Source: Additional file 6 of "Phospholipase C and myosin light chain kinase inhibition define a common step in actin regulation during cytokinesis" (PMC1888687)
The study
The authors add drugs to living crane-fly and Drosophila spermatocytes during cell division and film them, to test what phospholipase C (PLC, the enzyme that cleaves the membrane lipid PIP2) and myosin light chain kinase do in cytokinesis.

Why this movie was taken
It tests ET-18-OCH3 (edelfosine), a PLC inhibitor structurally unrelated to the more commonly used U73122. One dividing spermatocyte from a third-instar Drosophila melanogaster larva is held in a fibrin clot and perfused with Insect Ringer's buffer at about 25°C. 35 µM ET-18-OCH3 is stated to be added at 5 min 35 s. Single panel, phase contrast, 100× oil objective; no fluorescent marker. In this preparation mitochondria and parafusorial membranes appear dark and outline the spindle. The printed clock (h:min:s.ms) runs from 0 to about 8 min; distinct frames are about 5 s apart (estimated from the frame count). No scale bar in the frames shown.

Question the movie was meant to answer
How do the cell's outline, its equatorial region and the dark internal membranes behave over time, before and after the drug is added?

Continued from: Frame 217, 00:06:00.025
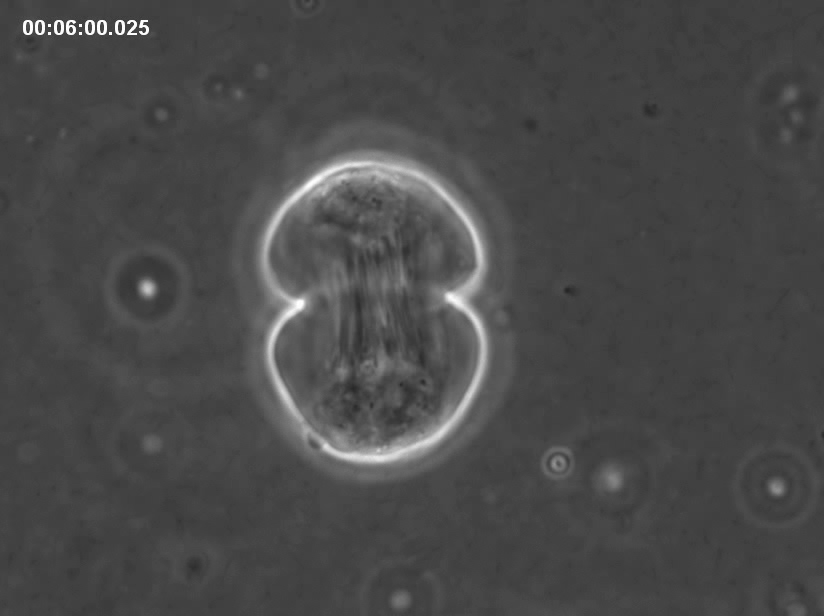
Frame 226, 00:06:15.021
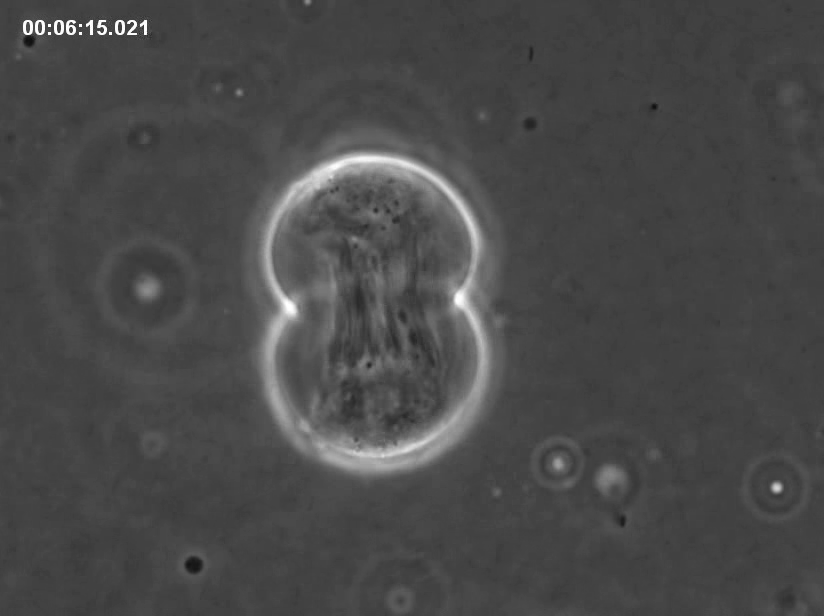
The contractile ring has stopped closing and has probably begun to slacken 40 seconds after ET-18-OCH3 arrived, although the cleft is still sharp. In the first 5 seconds the equator narrows slightly, as do the lobes. It then looks about 13% wider in a single step that coincides with refocusing, and stays near that width for the last 5 seconds. Most of this step is optical, since sudden relaxation would probably not stop so abruptly. But in the similar plane at 5:50 the equator was no wider than now, while the lobes were about 4–6% wider, so the cleft is already shallower relative to the cell. The closure seen up to 6:00 has therefore not continued.

A ring that first holds and then yields fits a gradual loss of active myosin or of membrane anchorage, which would follow if PLC inhibition takes tens of seconds to develop; this frame cannot tell these apart.

The lobe's flattened flank looks rounded in this plane. Mitochondrial and parafusorial strands still cross the equator unpinched, spreading somewhat into one lobe, and the spindle's membrane sheath remains intact.

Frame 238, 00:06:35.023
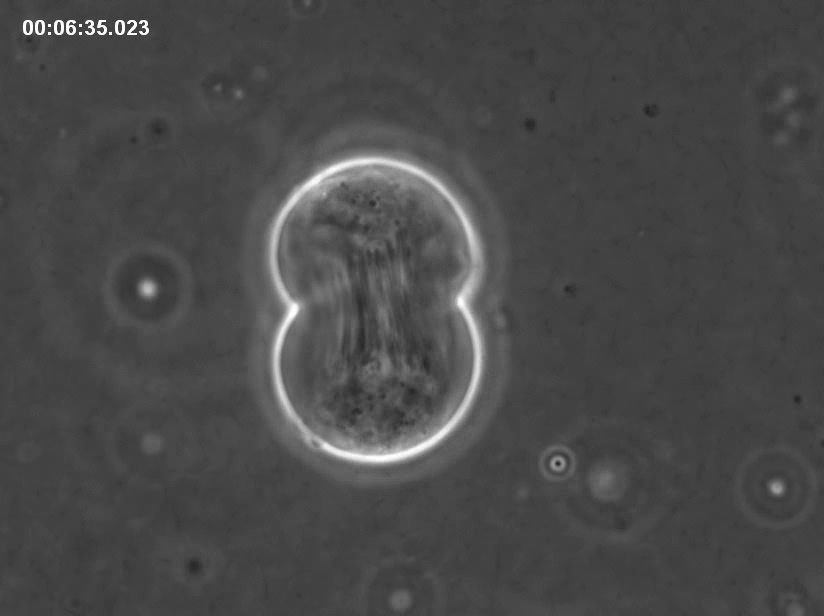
The contractile ring is giving way slowly one minute after ET-18-OCH3 arrived, although it still keeps a cleft on both sides. The distance between the furrow tips stays constant within about 1% through these 20 seconds, while sharper focus makes the lobes look 3–5% narrower. That steady width is misleading: 30 seconds ago, when the same sharpening brought this plane into view, the equator was clearly narrower. Compared with 6:00 in a matching plane, the equator is now about 10% wider (between 3 and 12% depending on how the tips are placed) and the lobes about 6% narrower. The equator has gone from about seven-tenths to about four-fifths of lobe width, and the overhanging shoulder beside one tip has become an open, rounded notch.

The two lobes now look nearly circular in outline, as expected when a weakening ring no longer dents the cell so sharply and cortical tension evens out its surface. Too little active myosin, as lowered PLC signalling might cause, or a loosening anchor could each do this, and a direct membrane effect of the drug remains possible.

The mitochondrial and parafusorial strands still span the midzone unpinched, but the outermost pale strands beside one furrow tip now curve inward where they were straight at 6:00. The small dark body at one lobe's edge persists, unidentified.

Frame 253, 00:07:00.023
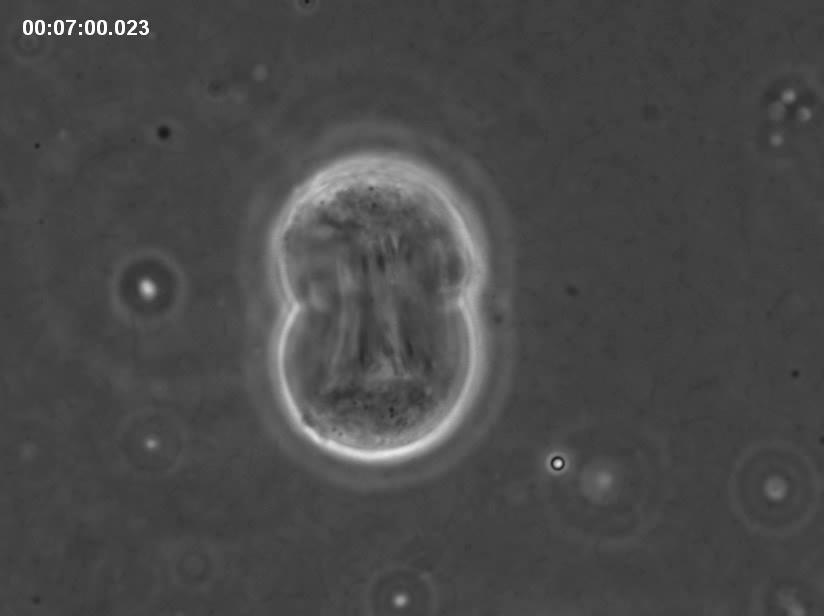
The furrow is reopening nearly a minute and a half after ET-18-OCH3 arrived, even though the distance between its tips appears unchanged over these 25 seconds. The focal plane drifts away from the equator meanwhile, and before the drug the same kind of drift made the equator look steadily narrower. A constant apparent width therefore hides some widening. The plane now resembles that of 6:05, and against it the equator is about 8–14% wider while the lobes are about 5% narrower. The cleft's softer outline comes partly from blurring of the whole cell edge, but the shallower indentation does not.

The ring still indents both sides, so some tension or residual structure remains, but not enough to hold its earlier constriction. That slow yielding fits reduced myosin activation or loosening anchorage and does not identify PLC as the cause.

The mitochondrial and parafusorial strands still cross the equator, splaying around a pale wedge near one pole. They look sparser at the equator, probably because a different layer of the spindle sheath is in focus, so loss of these membranes cannot be inferred.

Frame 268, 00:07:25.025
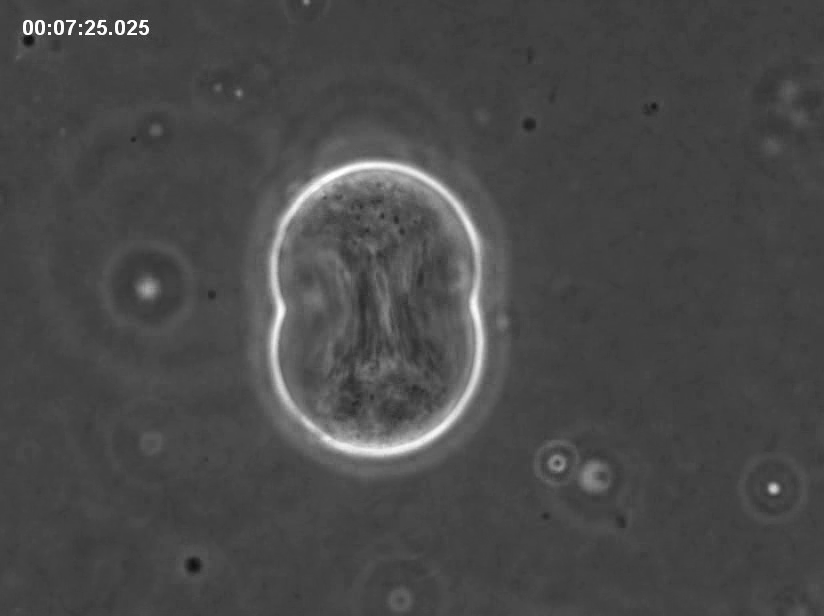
The contractile ring is losing its hold on the equator, and the furrow is clearly shallower. As the cell comes into sharp focus between 7:05 and 7:10, the equator looks about 11% wider while the lobe nearer one pole does not widen. Refocusing contributes to the suddenness, but the widening itself is real: the plane at 7:10 closely matches that of 6:30, and between those times the equator widened by about 8–10% while the lobes kept the same width. It then widens by about 2% in 10 seconds and by another 3% in the last 5 seconds, with a smaller refocus. The equator is now more than nine-tenths as wide as the lobes, and the cleft is blunt on both sides.

Too little active myosin or weakened ring anchorage after PIP2 turnover is blocked could each explain the falling tension, as could a direct membrane effect of the lipid drug.

Mitochondrial and parafusorial strands still bridge the midzone, splaying toward both poles, and the outer ones bow inward in an arc beside one furrow tip, enclosing clear cytoplasm. The spindle's membrane sheath has thus outlasted the drug, so its disassembly does not explain the shallower furrow.

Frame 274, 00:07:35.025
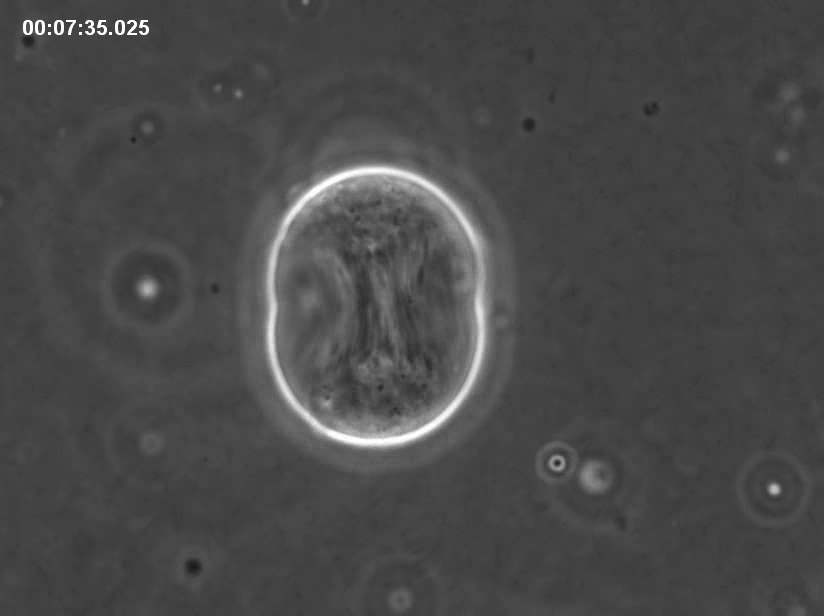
The contractile ring has now lost its hold, and the furrow is regressing two minutes after ET-18-OCH3 arrived. The equator widens by about 6% in 10 seconds, in two successive steps, while the lobes widen by only about 2–3% and the poles draw together by 5–6%. A focus change alone would not readily make the cell wider at the equator yet shorter, so the reopening is real and is speeding up. Only shallow dimples remain on both sides.

The cell is probably rounding up passively: cortical tension and internal pressure push the equator out once the ring no longer resists them, which would explain why it now opens about ten times faster than it closed. Inactive myosin, actin loss or failed membrane anchorage could each release the ring; both sides opening together does not distinguish them.

Mitochondrial and parafusorial strands still bridge the midzone, bowed but continuous, so the spindle's membrane sheath has not collapsed with the furrow.

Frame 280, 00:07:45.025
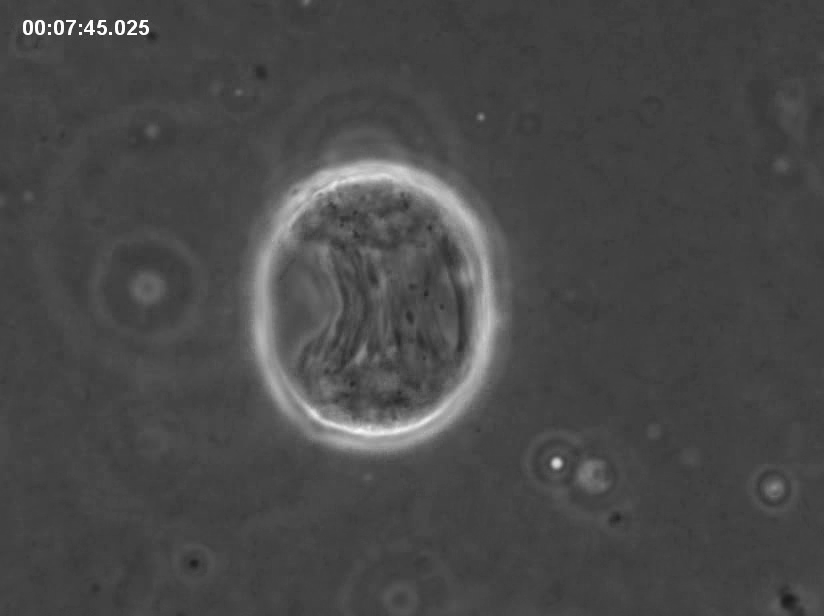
The contractile ring no longer indents the cell: the furrow has fully regressed in the visible outline, just over two minutes after ET-18-OCH3 arrived. In the first 5 seconds, with focus nearly steady, both dimples almost vanish as the equator widens by about 2% and the poles draw together by a similar amount. The last step thickens the cell edge, so its width cannot be trusted, but no two-sided notch remains. The spermatocyte is again one oval cell, as expected when cortical tension and internal pressure round it without an opposing ring. Ring remnants could persist unseen, and one drugged cell cannot separate PLC inhibition from a direct membrane effect.

The mitochondrial and parafusorial strands still span the midzone. On one side they bow inward around a broad zone of clear cytoplasm, while on the other they lie close to the cortex. This bow persists without a furrow, so current ring pressure cannot be holding it; displaced cytoplasm or an off-centre spindle may be.

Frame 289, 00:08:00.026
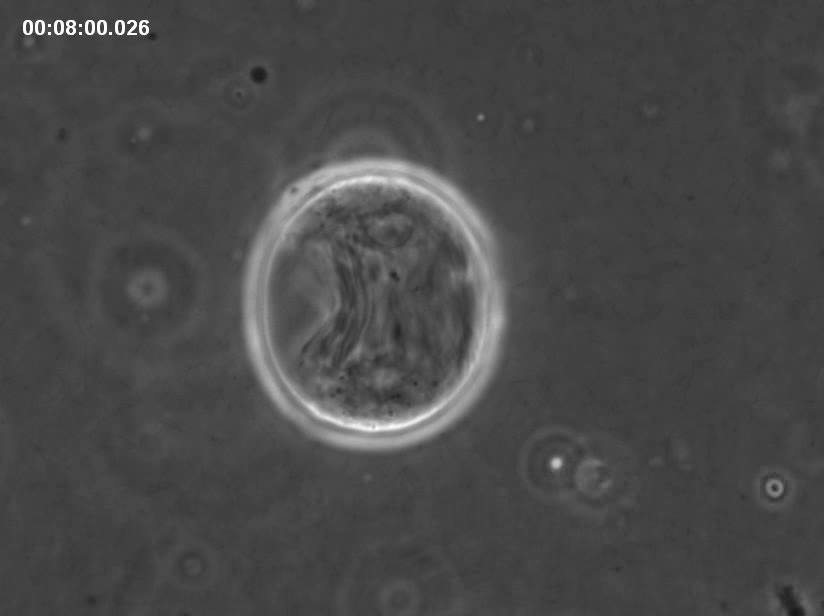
The spermatocyte stays a single rounded cell, with no sign of a renewed furrow nearly two and a half minutes after ET-18-OCH3 arrived. A focus step doubles the cell edge in the first 5 seconds and accounts for most of the apparent widening. In the steady plane that follows, overall dimensions change by only about 1%, but the nearly straight equatorial flanks become slightly more convex, as expected if cortical tension is still smoothing the cell with little opposing ring force.

Mitochondrial and parafusorial strands still bridge the midzone, bowed around the same clear cytoplasm, so losing the furrow has not meant losing the spindle's membrane sheath. An oval body bordered by dark membrane now persists near one pole, with a fainter pale patch near the other. These strengthen the case for re-forming daughter nuclei, which would leave two nuclei in one cytoplasm, though phase contrast cannot confirm it. The timing fits a need for PLC to keep the ring working, but this cell alone cannot exclude a direct membrane effect or perfusion.

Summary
A spermatocyte divides by tightening an actin and myosin II ring, anchored to the membrane, around its equator. Myosin activity and PIP2-dependent anchorage probably sustain this ring, though neither is visible here. At 0:00 the furrow was shallow. By 5:30 the untreated ring had deepened it slowly into a sharp two-sided cleft, narrowing the equator by about 12% at up to about 3% per minute; the apparent fast phase near 4:20 was largely optical. ET-18-OCH3 arrived at 5:35, with about 10 seconds of lost focus. The furrow was deepest at about 5:55 to 6:05, so the ring kept closing for some 20 to 30 seconds. By 6:15 closure had stopped. Matching focal planes then show the equator reopening, by roughly 10% between 6:00 and 6:40 and 8–10% between 6:30 and 7:10, although focus drift kept its apparent width constant until 7:05. Regression sped up after 7:20, when the equator widened as the poles drew together. By 7:45 no notch remained, and at 8:00 the spermatocyte was one rounded cell. The mitochondria and parafusorial membranes stayed as strands throughout; those on one side began to bow inward at about 6:30, so the membrane sheath outlasted the furrow.

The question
The movie answers the descriptive question clearly for outline and equator, and partly for the internal membranes. Before drug, the cell was elongated and its furrow slowly deepened (0:00 to 5:30). After drug, the furrow briefly deepened further (to about 6:05), yielded slowly (6:10 to 7:20), then opened quickly (7:20 to 7:45), leaving a rounded cell (8:00). Dark strands spanned the midzone in focused views, but changing planes hide whether some were lost. In companion movies, an untreated spermatocyte kept its furrow for over 20 minutes, while one given the unrelated PLC inhibitor U73122 lost its furrow within about 4 minutes, its strands likewise bowed around clear cytoplasm. This supports a need for PLC in maintaining the ring, in line with the role of PIP2 in furrow maintenance (PMC8870657). The mechanism is answered only partly: one cell, without a vehicle control or PLC readout, cannot exclude a direct membrane effect.

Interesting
First, the furrow yielded slowly for about a minute, then opened about ten times faster than it had closed. Ring tension or anchorage may decline gradually until cortical tension overcomes it. I am fairly confident of the sequence but not of the cause. Filming fluorescent myosin light chain with a PIP2 sensor, with vehicle and washout controls, would show whether myosin leaves first or the ring detaches intact.

Second, at 8:00 the strands bow inward around clear cytoplasm on one side but lie near the cortex on the other. The bow began while the furrow was reopening and stays after it has gone. The spindle may be off-centre or buckled as the cell shortens, or keep a shape the furrow helped give it. The bow is clear; its cause is a guess. Labelled microtubules and mitochondria filmed in three dimensions could distinguish these.

Third, an oval body near one pole and a fainter patch near the other appear late. They may be re-forming nuclei, meaning meiotic exit continues without cytokinesis; similar pale bodies appear in the untreated companion cell after furrowing. Confidence is moderate to low; histone and nuclear-envelope markers with longer filming would test it.

